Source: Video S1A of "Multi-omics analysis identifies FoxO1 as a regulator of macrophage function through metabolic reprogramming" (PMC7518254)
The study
The authors compare bone marrow-derived macrophages from mice lacking the transcription factor FoxO1 in myeloid cells (FoxO1 mKO) with those from littermate controls (FoxO1 fl/fl), looking at gene expression, metabolism, movement and interaction with tumour cells in vitro.

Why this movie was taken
It is one of a pair (S1A, S1B) from the co-culture assay comparing control and FoxO1 mKO macrophages; the caption does not say which genotype is in S1A. Macrophages labelled with APC-F4/80 antibody (surface marker, shown blue) were plated in 96-well plates and left to adhere overnight; mCherry-expressing mouse B16-F10 melanoma cells (red) were then added (nominally 10,000 macrophages and 20,000 tumour cells per well). Single panel, confocal high-content imaging, 20x water objective, 37 °C, 5% CO2. The methods give 30 min intervals and 96 time points, but a figure legend says cells were counted every 20 min; this file has 86 frames and no clock, so exact timing is uncertain. Scale bar 200 µm.

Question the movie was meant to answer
What happens to the tumour cells and the macrophages over time when they are cultured together?

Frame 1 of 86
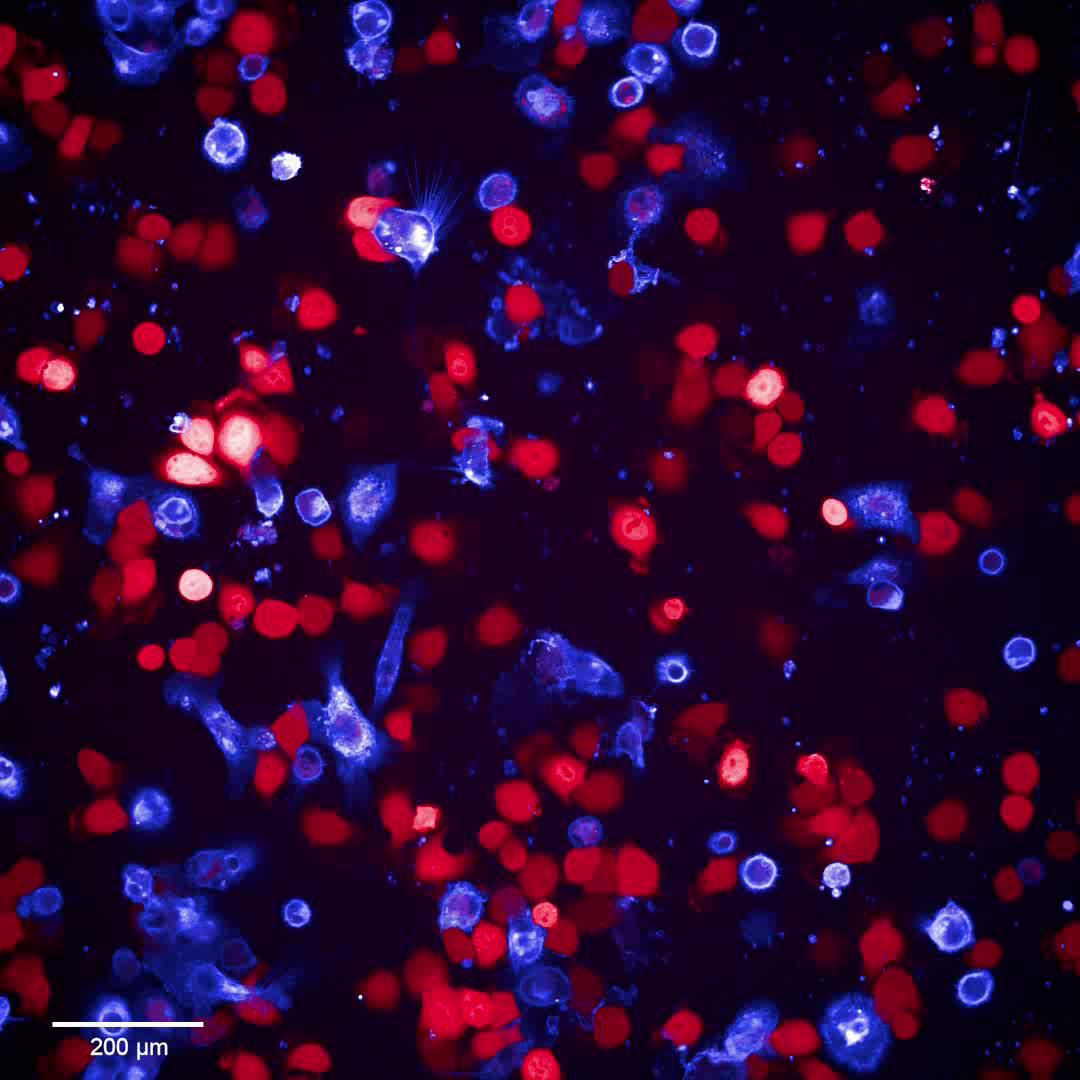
Two cell populations share this well and can act on each other. The macrophages, marked by F4/80 antibody on their surface, patrol by extending and retracting protrusions. In other systems they engulf dying cells or cells coated in "eat me" signals, but live tumour cells often resist through signals such as CD47, and macrophages can also support tumour growth. The B16-F10 melanoma cells fill their cytoplasm with mCherry, so their number and shape report survival, division and spreading. The co-culture asks which side gains ground, and the paired movie asks whether macrophage FoxO1 matters; the genotype here is unknown.

At the start, tumour cells outnumber macrophages, roughly as plated. Most are rounded or only slightly angular, as expected of recently added cells still attaching, and their mCherry levels vary widely. Macrophages are mixed: some are flat and elongated, while others are round with F4/80 outlining the membrane. One carries a fan of fine fibres, either filopodia or retraction fibres, and presses against two tumour cells on its opposite side. Many others also touch tumour cells, but contact or overlap in one image does not show engulfment. Small F4/80-positive fragments probably come from shed membrane or dead macrophages, so some loss may precede filming.

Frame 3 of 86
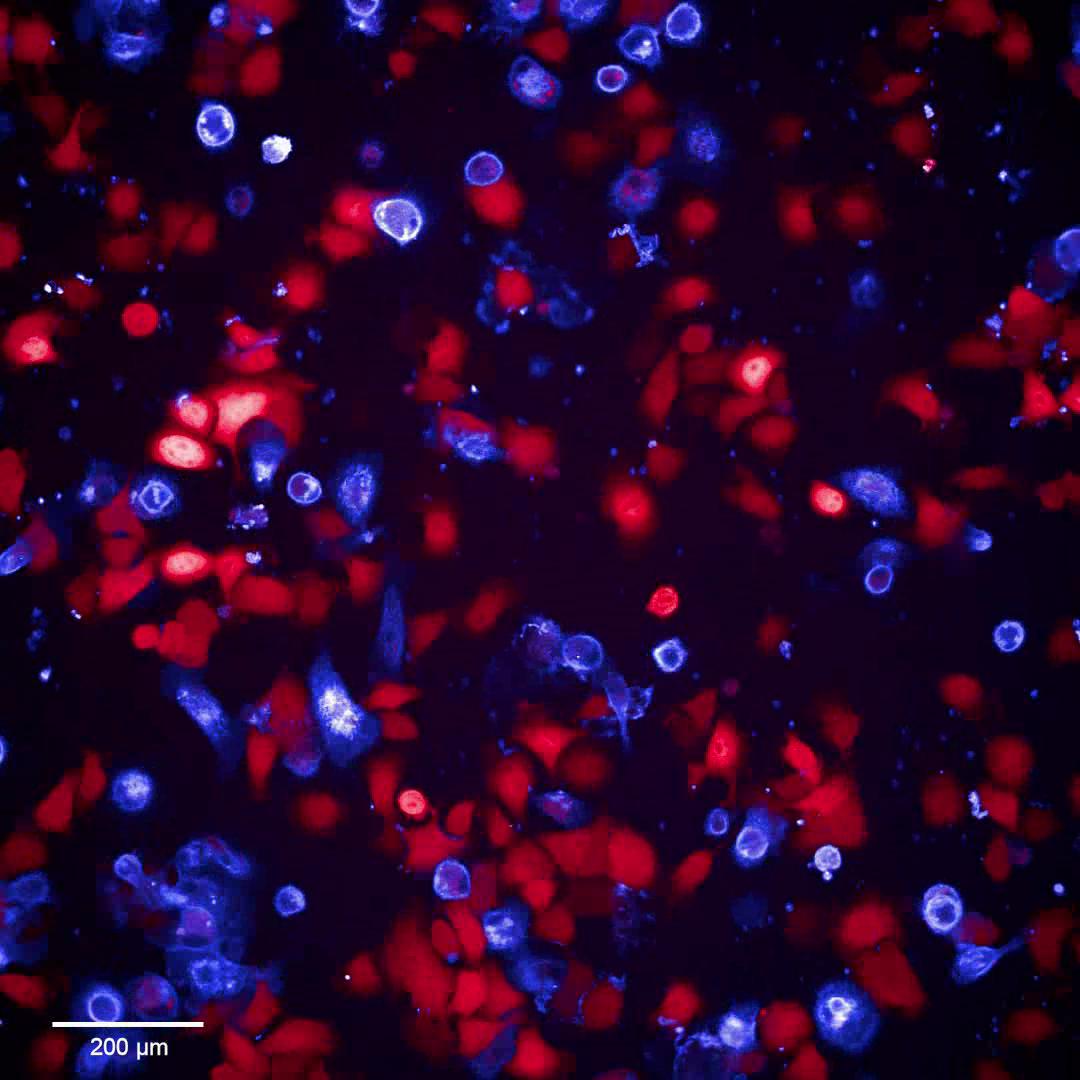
The melanoma cells are settling and spreading. Over two intervals, roughly 40–60 min, many rounded cells become angular or spindle-shaped and some put out thin tips. The brightly labelled round cell below the bright cluster becomes a lens shape by the third frame. Integrin adhesions and actin-driven protrusion probably drive this, as in other freshly plated cells. A few tumour cells stay round, which could mean late attachment, mitosis or injury.

Macrophages remodel in both directions. The one with the fan of fibres has rounded up by the second frame and lost the fan, so those were more likely retraction fibres than exploring filopodia. It stays beside its two tumour neighbours without visibly taking them in. A broad, flat macrophage near the centre also contracts, while a round one near the lower right extends a tail. In the bright cluster, a tumour cell now curves around a macrophage, showing close contact but not engulfment. Neither population has clearly gained ground.

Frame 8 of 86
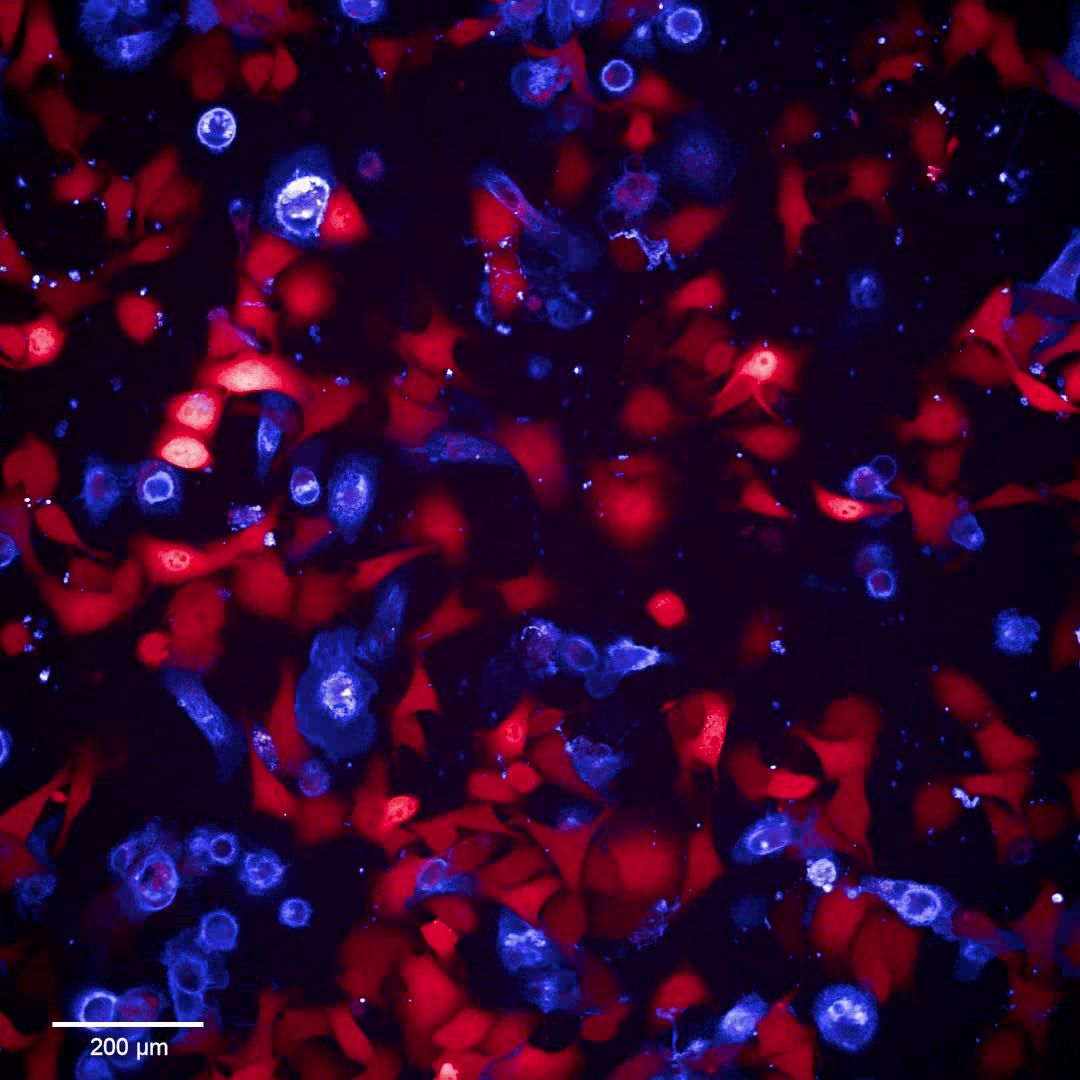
The clearest macrophage action is probably clearance of a dead cell. The strongly F4/80-labelled macrophage at upper left flattens and crawls toward a small, round F4/80-bright body, touches it, and within one interval the body is gone while the macrophage rounds up around a bright internal ring. This fits efferocytosis of a dying macrophage, although a detached body riding on top could look similar. The melanoma cell pressed against this macrophage stays intact and mCherry-filled, so contact alone does not trigger engulfment.

Over roughly 100–150 min, most melanoma cells complete spreading into spindle or multipolar shapes. One bright cell near the centre stays round throughout, making mitosis less likely than poor attachment or injury. Macrophages also polarise: several elongate, and one at lower left spreads a thin lamella around its F4/80-rich centre. The neighbouring macrophage sheet breaks into rounded cells, one enclosing faint mCherry, possibly ingested tumour material. No wholesale tumour loss is visible.

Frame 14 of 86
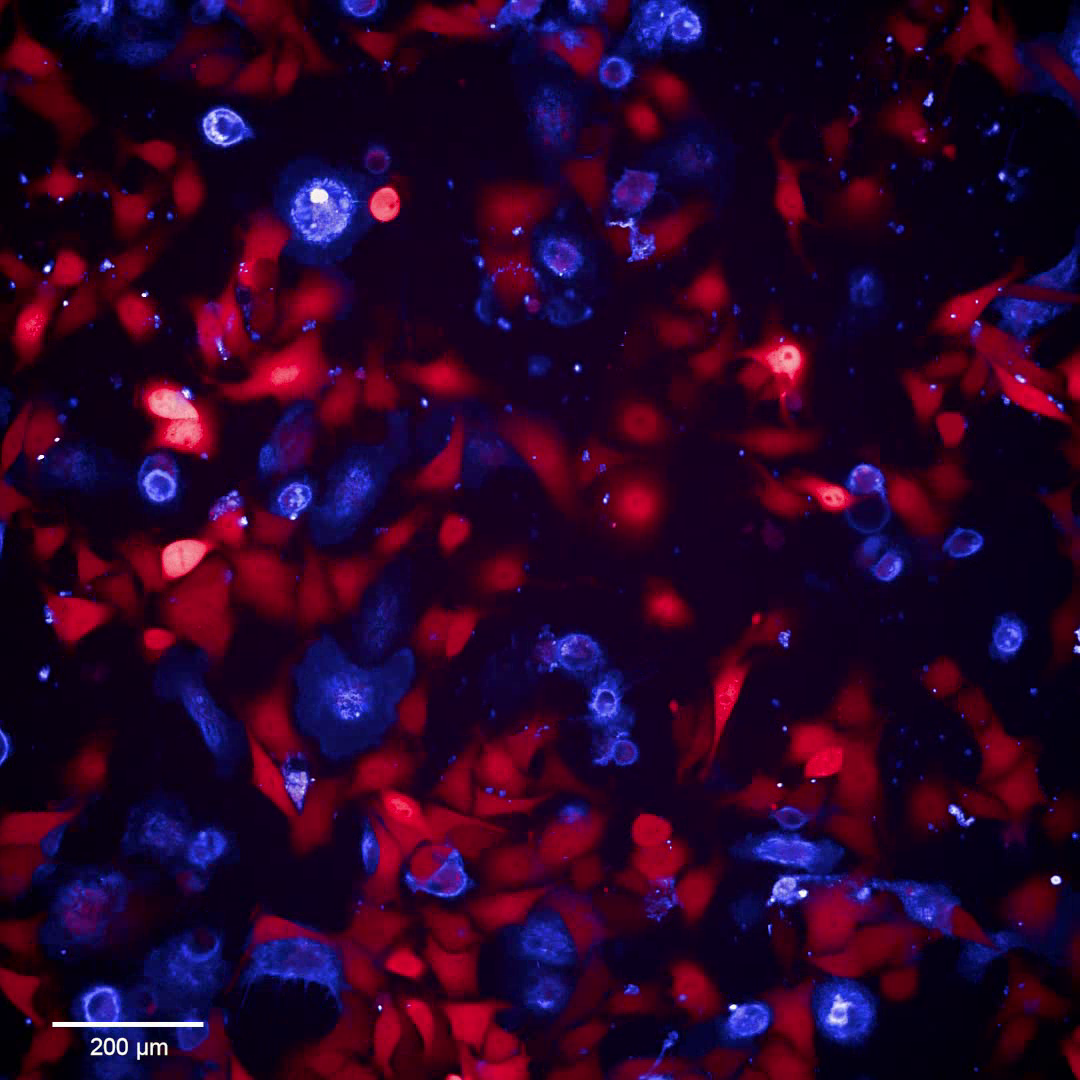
The melanoma cells appear to be moving from attachment into proliferation, while one macrophage may be attempting to engulf a tumour cell. Over roughly 2–3 h, a tumour cell toward the right edge rounds up and is replaced by a close pair one interval later, the pattern expected of division. By the last frame, the cell below the bright cluster has also rounded and lost its visible nucleus, so it is probably in mitosis.

In the crowded lower centre, a macrophage curves around a rounded mCherry-positive body over the last two or three frames, leaving an F4/80-rich crescent along one side. This could be a phagocytic cup, but overlap is still possible.

In the upper-left macrophage, the bright ring condenses into a compact spot, supporting ingestion and phagosome compaction. Its tumour neighbour stretches, then apparently rounds up beside it, uneaten. At lower left, another macrophage advances behind a broad lamella, trailing fine retraction fibres.

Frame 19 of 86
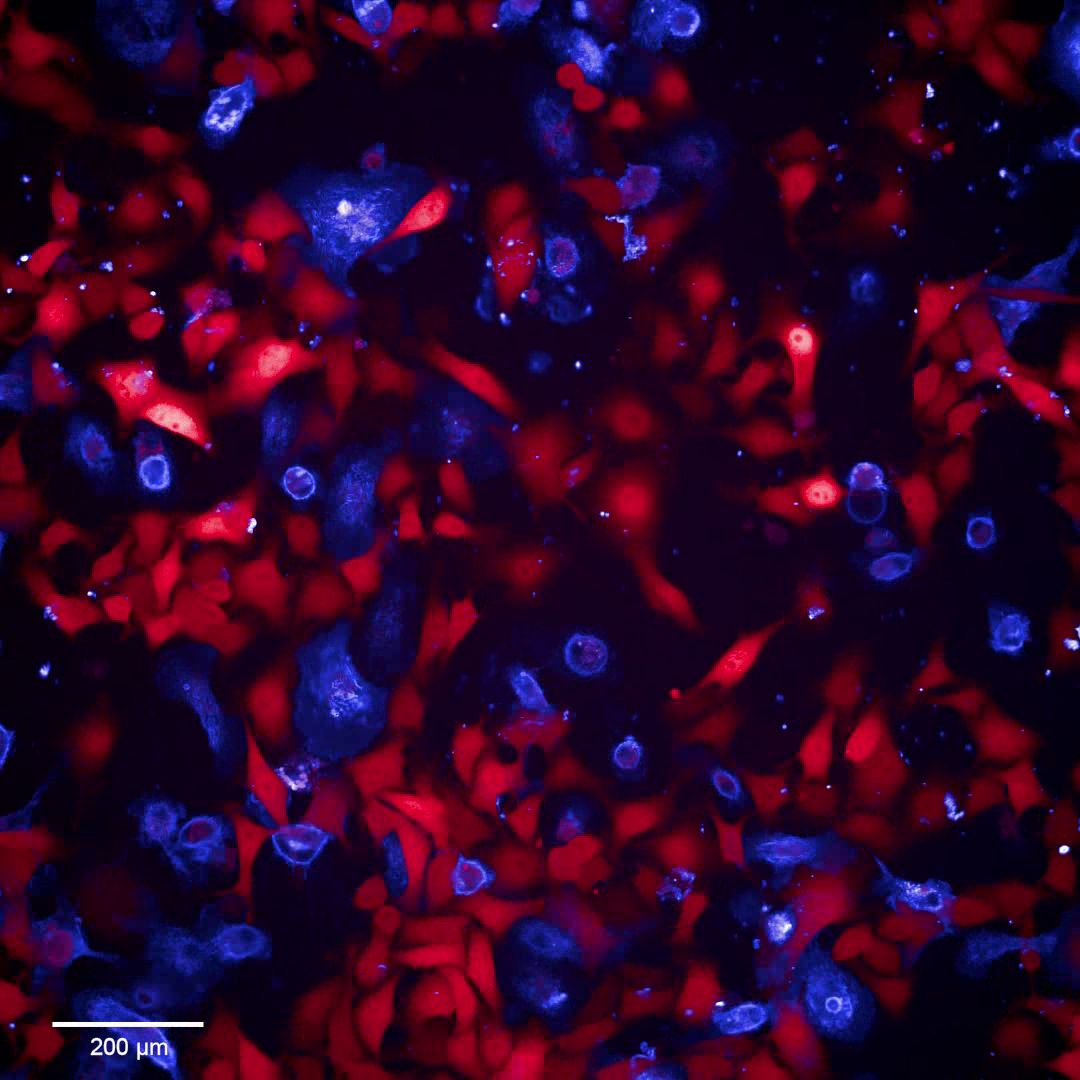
The melanoma cells are now clearly proliferating. The rounded cell below the bright cluster becomes two spreading daughters within one interval, confirming mitosis. Near the top, another tumour cell rounds up, splits into a close pair one interval later and then flattens, and new pairs appear elsewhere. Tumour cover thickens, especially in the lower centre. The rounded neighbour of the upper-left macrophage, however, simply respread as one cell, so its rounding was not division.

That macrophage spreads into a broad sheet while its compact spot shrinks slightly, consistent with continued phagosome processing. In the lower centre, the suspected phagocytic cup does not close around its target. The F4/80 crescent contracts at frame 15 into a ring around the macrophage's own body, while the tumour cell stays beside it, outside the ring and about as full of mCherry as before. The ring's dim mCherry interior is only slightly above that of round macrophages with no tumour cell attached, so at most a small piece was taken.

The lower-left macrophage travels roughly 170 µm, about 1–2 µm/min, draws out a tail and rounds up against two spindle-shaped tumour cells, with tumour-poor space still behind it. Any killing is too rare to offset division.

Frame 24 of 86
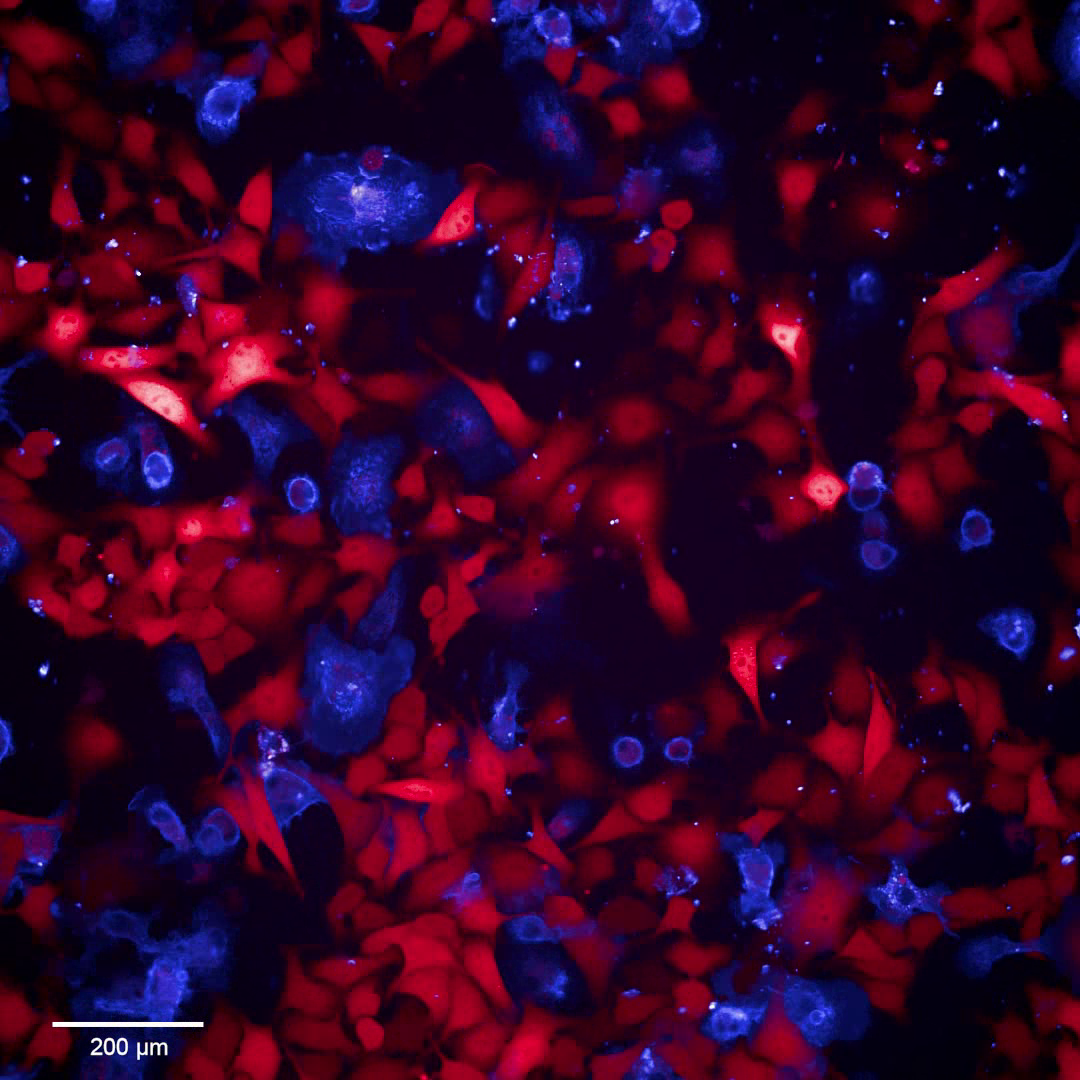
Tumour growth still outpaces any killing. Near the top, another melanoma cell rounds and becomes a close pair within one interval, probably by division. The lower-centre cells pack into a nearly continuous sheet.

The macrophages keep remodelling, and one makes a likely approach to dead material. In the lower right, a broad macrophage extends from frame 21 toward a small, F4/80-bright body of the kind expected from a dead macrophage, and its edge overlaps that body by frame 24. This looks like the start of clearance rather than an attack on a tumour cell. The upper-left macrophage withdraws its tail and spreads into a broad disc with F4/80-rich ridges around its compact spot, probably membrane folds. Its tumour neighbour shortens, then stretches out again intact. The lower-left macrophage respreads behind a lamella while adjacent tumour spindles elongate, and the gap beside it stays mostly open.

In the lower centre, an elongated macrophage rounds up beside another; both are separate cells throughout, so this is a meeting and not a division. A larger round macrophage nearby loses its outline over two intervals, by flattening or leaving the focal plane. The ring in the crowded sheet breaks into faint F4/80 patches as that macrophage spreads or sinks among tumour cells.

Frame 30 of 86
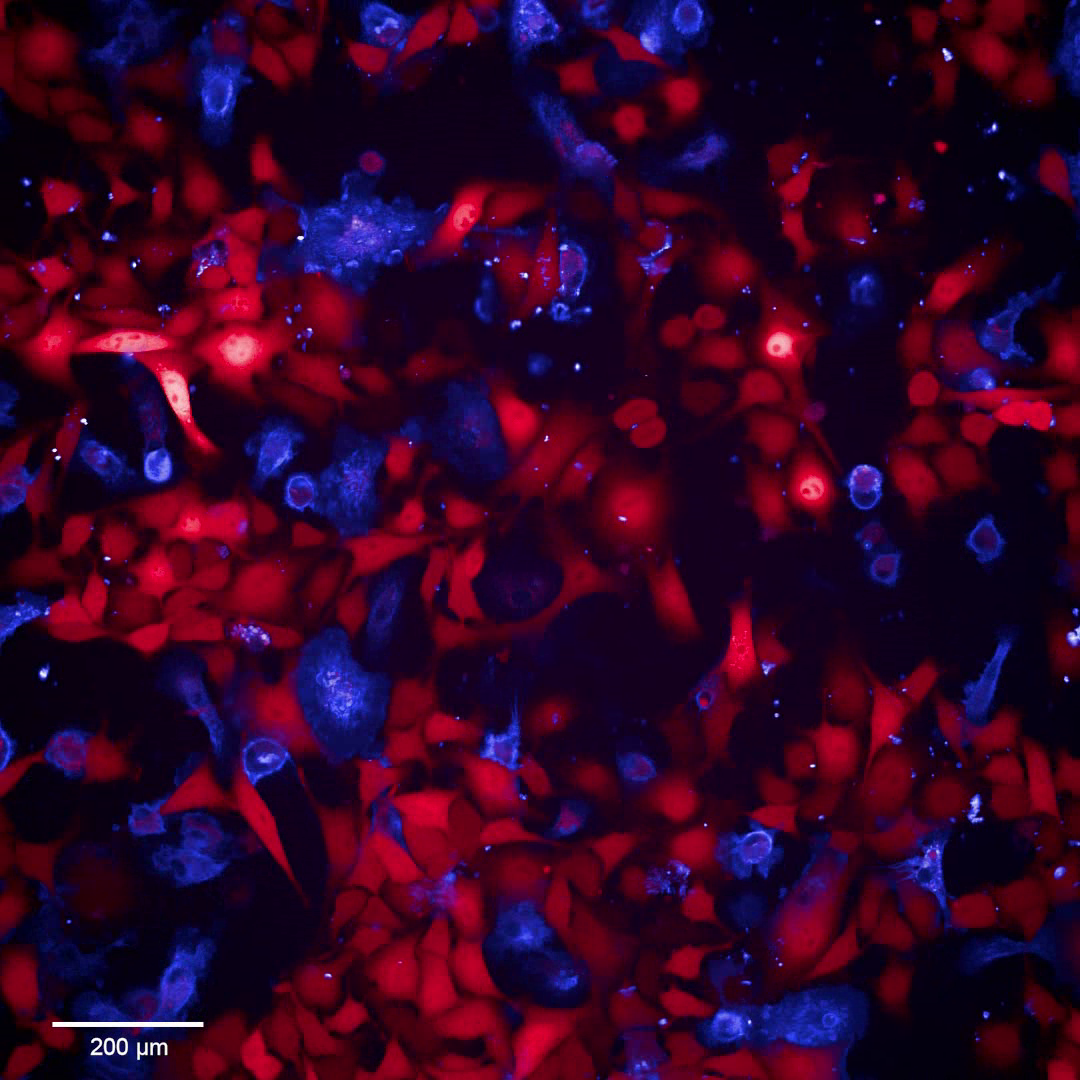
The melanoma cells keep dividing while the macrophages open space among them and clear debris. One tumour cell beside the upper-left macrophage splits into a close pair and respreads, another divides near the bright cluster, and a third near the centre rounds up and becomes a pair by the last frame.

A thin macrophage probably pushes into the central tumour sheet. A smooth, rounded gap opens at frames 26–27, and a weak F4/80 signal, about twice that of nearby empty substrate, fills it to its edges while the tumour cell bordering it bends into a rim. Bright spindle cells curve along a similar gap at left, still intact.

In the lower right, the F4/80-bright body touched at frame 24 is no longer separate by frame 25. The macrophage that reached it carries a bright patch, which breaks into spots by frames 26–27, the sequence expected of efferocytosis and phagosome processing. The upper-left macrophage contracts into a ruffled sheet and its compact spot fades. A small mCherry body stays at its edge, not visibly taken in.

In the lower centre, the two round macrophages separate. One crawls toward a tumour cell and becomes a smaller F4/80 ring with a bright mCherry core, possibly swallowed debris. No wholesale killing is visible.

